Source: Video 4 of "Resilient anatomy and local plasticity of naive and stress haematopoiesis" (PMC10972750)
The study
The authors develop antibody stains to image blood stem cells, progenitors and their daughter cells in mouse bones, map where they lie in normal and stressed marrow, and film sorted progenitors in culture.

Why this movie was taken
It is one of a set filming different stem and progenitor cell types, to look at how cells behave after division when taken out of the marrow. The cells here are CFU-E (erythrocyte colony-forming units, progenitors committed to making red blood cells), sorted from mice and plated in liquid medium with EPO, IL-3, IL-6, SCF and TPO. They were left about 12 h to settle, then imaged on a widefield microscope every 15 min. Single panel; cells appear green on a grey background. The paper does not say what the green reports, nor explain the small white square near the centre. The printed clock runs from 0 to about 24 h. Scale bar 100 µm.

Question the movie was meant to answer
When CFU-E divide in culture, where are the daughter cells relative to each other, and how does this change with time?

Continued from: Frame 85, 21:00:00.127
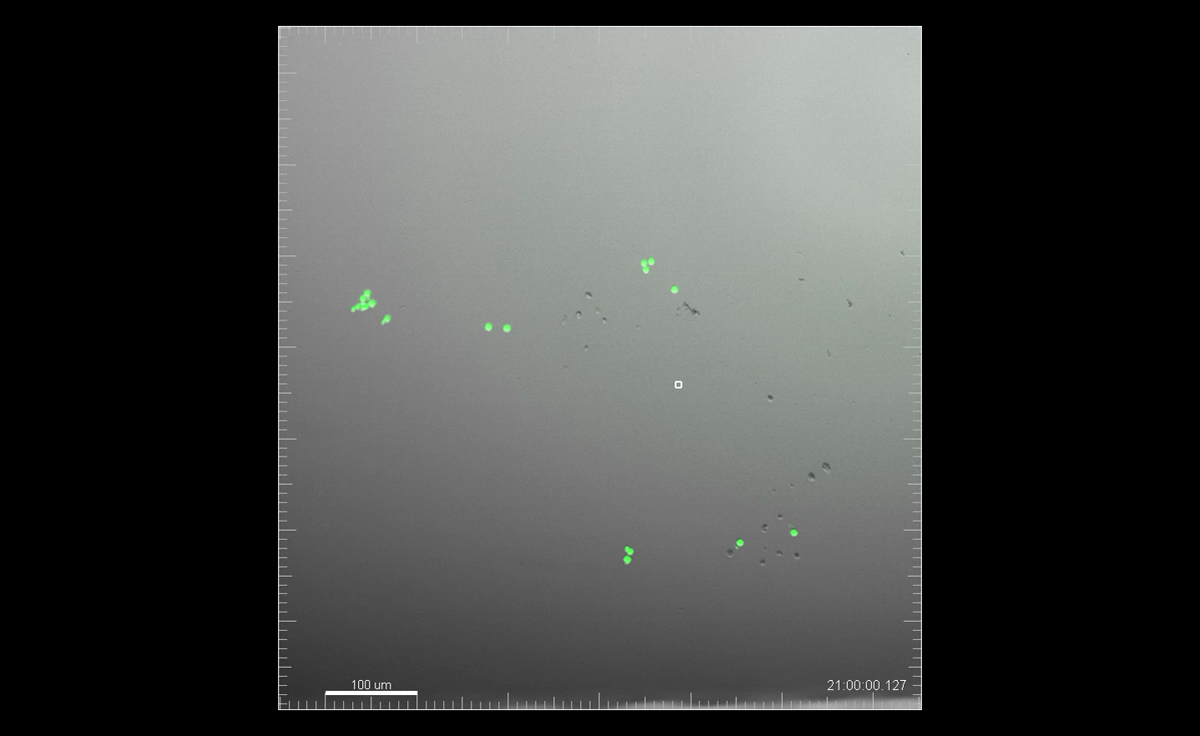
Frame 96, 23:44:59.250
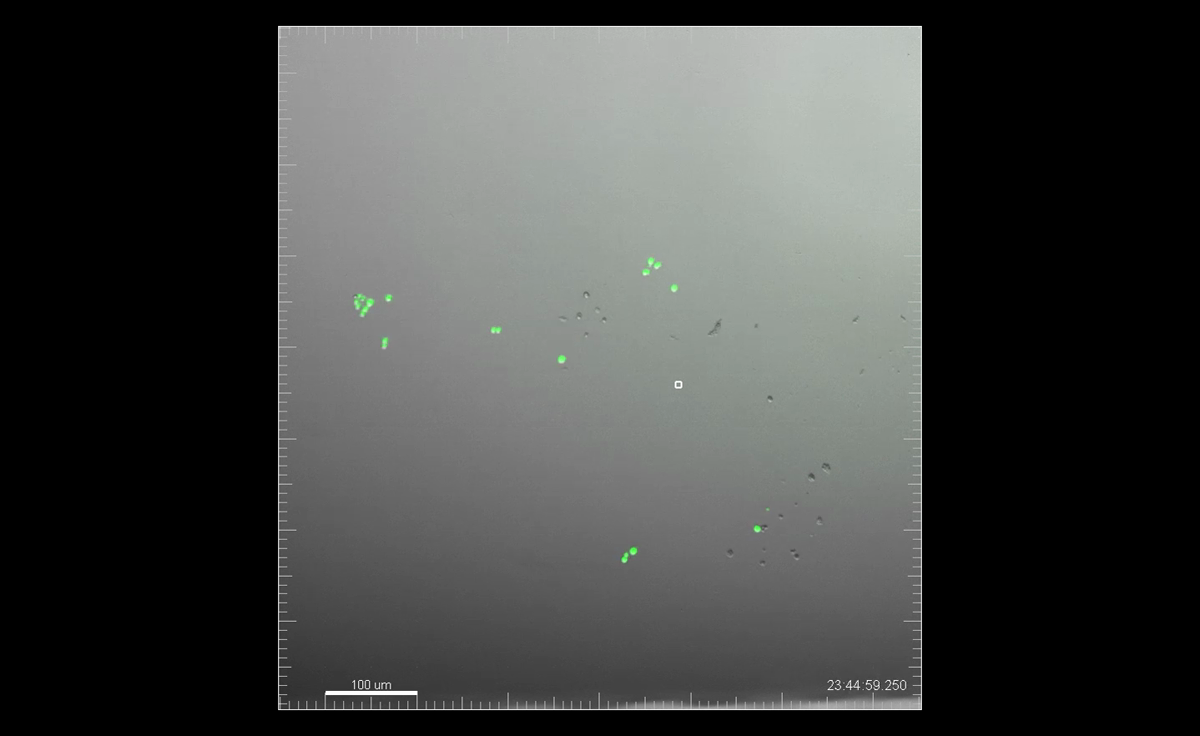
The surviving families now lose their shared division timing. In the edge family's opened doublet, one cell divides by 22:15, about 8 h after its last division, leaving two small touching daughters of near-equal size, while its larger sister stays single and ends about 80 µm away. In the lowest family's far sister pair, the two small bodies persist beside their larger, undivided aunt, which supports a late division there, although fragmentation remains possible. Inherited timing therefore probably loosens with each generation.

Death also reaches single cells. One of the lowest family's parted sisters loses its signal between 23:30 and 23:45, while the other remains fluorescent, having moved up against an older remnant. Their deaths are thus not synchronous once apart.

The packed edge group is mixed: it breaks up into more small labelled bodies, dark material appears among them from 22:15, and a rounded cell detaches at 22:45. Some bodies may be daughters and others fragments. The two-lobed cell that left earlier keeps moving away, its lobes still joined.

The upper trio does not divide cleanly: from 21:30 its cells put out small lobes or taper, while their nearby single relative stays round. Overall, daughters begin in contact and later often separate, without a fixed schedule; crawling and currents remain unresolved.

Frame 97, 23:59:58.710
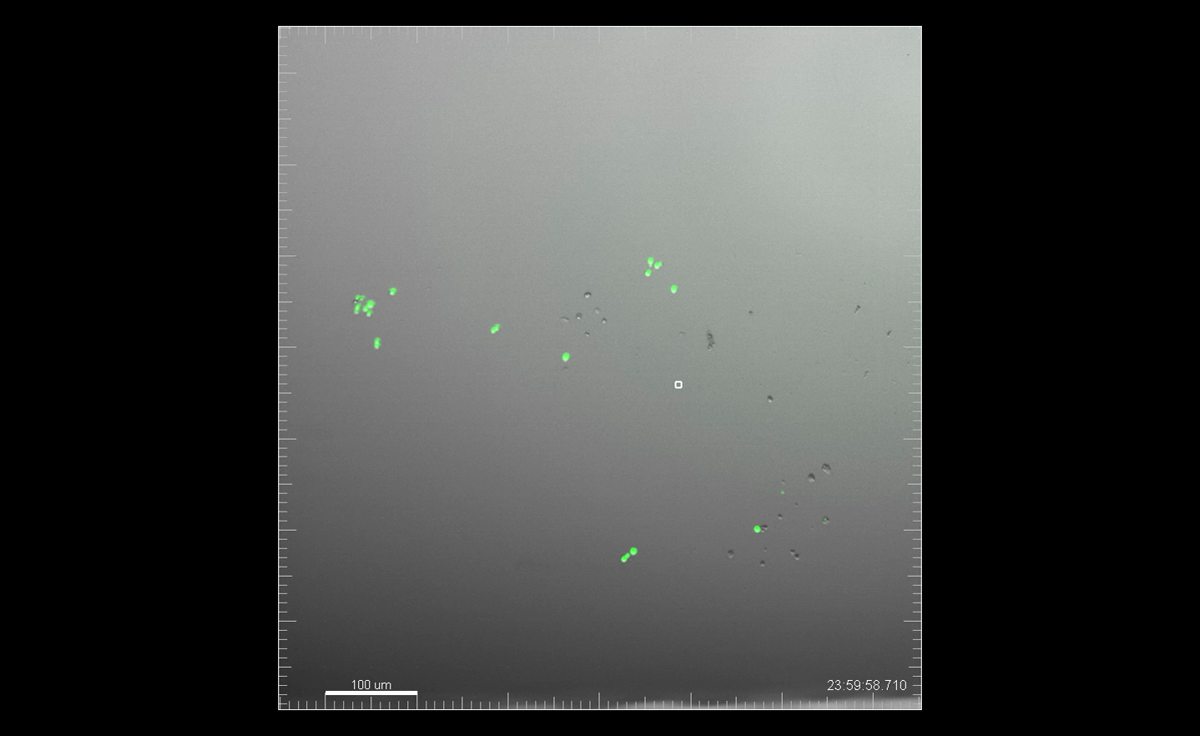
The packed edge group ends as a loosening cluster that is probably part dividing and part dying. Its original six cells have given about ten labelled bodies, including the detached ones. Some sit in near-equal pairs, as daughters would, while others are small and irregular beside dark material. Their persistent signal does not show that they are healthy, because the lowest family's fragments also stayed labelled for about 4-6 h before going dark.

No new division is clear in these last 15 minutes. The edge family's detached cell and detached small pair move in different directions, widening their gap from about 50 to nearly 60 µm. Nearby dark remnants barely move, so one uniform current cannot explain this; crawling or unequal attachment could. The newborn pair beyond them pivots but stays joined, about 80 µm from its larger aunt.

The upper trio stays close but loosens, one tapered cell standing slightly off from the others. The lowest family's chain of three holds together, so the clones finish part clustered and part dispersed.

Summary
CFU-E are red-cell progenitors kept alive and dividing by EPO and SCF signals. Out of the marrow, they formed small clones that divided fast, loosened and partly died. Four pairs, probably sisters, were present at 0:00. The lowest pair divided at 0:30-1:00 and both upper pairs at 4:45-5:15. Second divisions came at 8:45-9:45 in the lowest family, at 13:00-14:15 in the edge family and at 14:00-14:30 in one upper doublet, giving cycles of roughly 8-9.5 h. Relatives kept similar time even when apart. That timing loosened later: one lowest-family cell probably divided by 19:45 and its sister did not, one edge cell divided by 22:15 and its partner did not, and the packed edge subgroup, changing from 19:30, mixed probable divisions with fragmentation.

Death was common. The tapered pair lost its label cell by cell at 2:15 and 3:15-3:30. Half the lowest family fragmented from 13:00-13:45 and was dark by 19:30; one upper doublet fragmented by 15:15 and was dark by 18:15. Fragments stayed labelled for hours, then leaked within about 15 minutes, which fits apoptosis with secondary necrosis, but no death marker was used. Currents move debris here, so crawling is unproven.

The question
The movie answers this partly. Daughters begin in contact and usually remain so for hours, sliding and pivoting (quartets at 6:00). After the clearly seen divisions, daughters were still touching or within about 30 µm of relatives 2 h later. Families then often split into touching doublets: by 12:00 the upper doublets lie about 100 µm apart, while the edge quartet is still together. Doublets open later. The best evidence is two pairs of certain sisters, each born from an isolated cell at 9:15-9:45: one stayed together for about 6.5 h, then parted to about 50 µm by 18:00; the other pair was still joined at 24:00. The edge family's doublet opened to about 20 µm at 21:00 and about 80 µm by 24:00. Separation tends to grow with time but has no fixed schedule and can reverse, as when a lowest-family pair reached relatives at 10:15. Few clones, hidden parentage elsewhere, death and drift prevent a firm rate, and contact may differ in marrow.

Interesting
1. Close relatives died together. In the lowest family all four granddaughters of one doublet fragmented within about 45 minutes of each other, while cousins only about 35 µm away survived. This could mean inherited weakness in EPO-receptor signalling or survival proteins such as BCL-xL, a known target of that receptor (PMC8683474). In a cancer line, sister fates also matched beyond what proximity explained (PMC6299096). Moderately sure of the pattern, less of the cause, because relatives also share a neighbourhood and light damage is possible. Test: lineage tracking with caspase and STAT5 reporters, varied EPO and light dose, and relatives separated early.

2. Cell-cycle timing seemed inherited, then loosened. Separated relatives divided within about an hour of each other in the second round, while families were hours out of phase. Fairly sure for the second round; the third is blurred by possible fragmentation. Test: FUCCI cell-cycle reporters in many clones, comparing sisters, cousins and unrelated neighbours.

3. Doublets often travelled as units. At least two were certainly sisters, and a doublet was usually the last contact to break. Adhesion or a lingering midbody bridge could hold them; neither is visible, so the cause is a guess. Test: faster imaging with membrane and midbody markers, laser cutting of any bridge, and blocking adhesion.

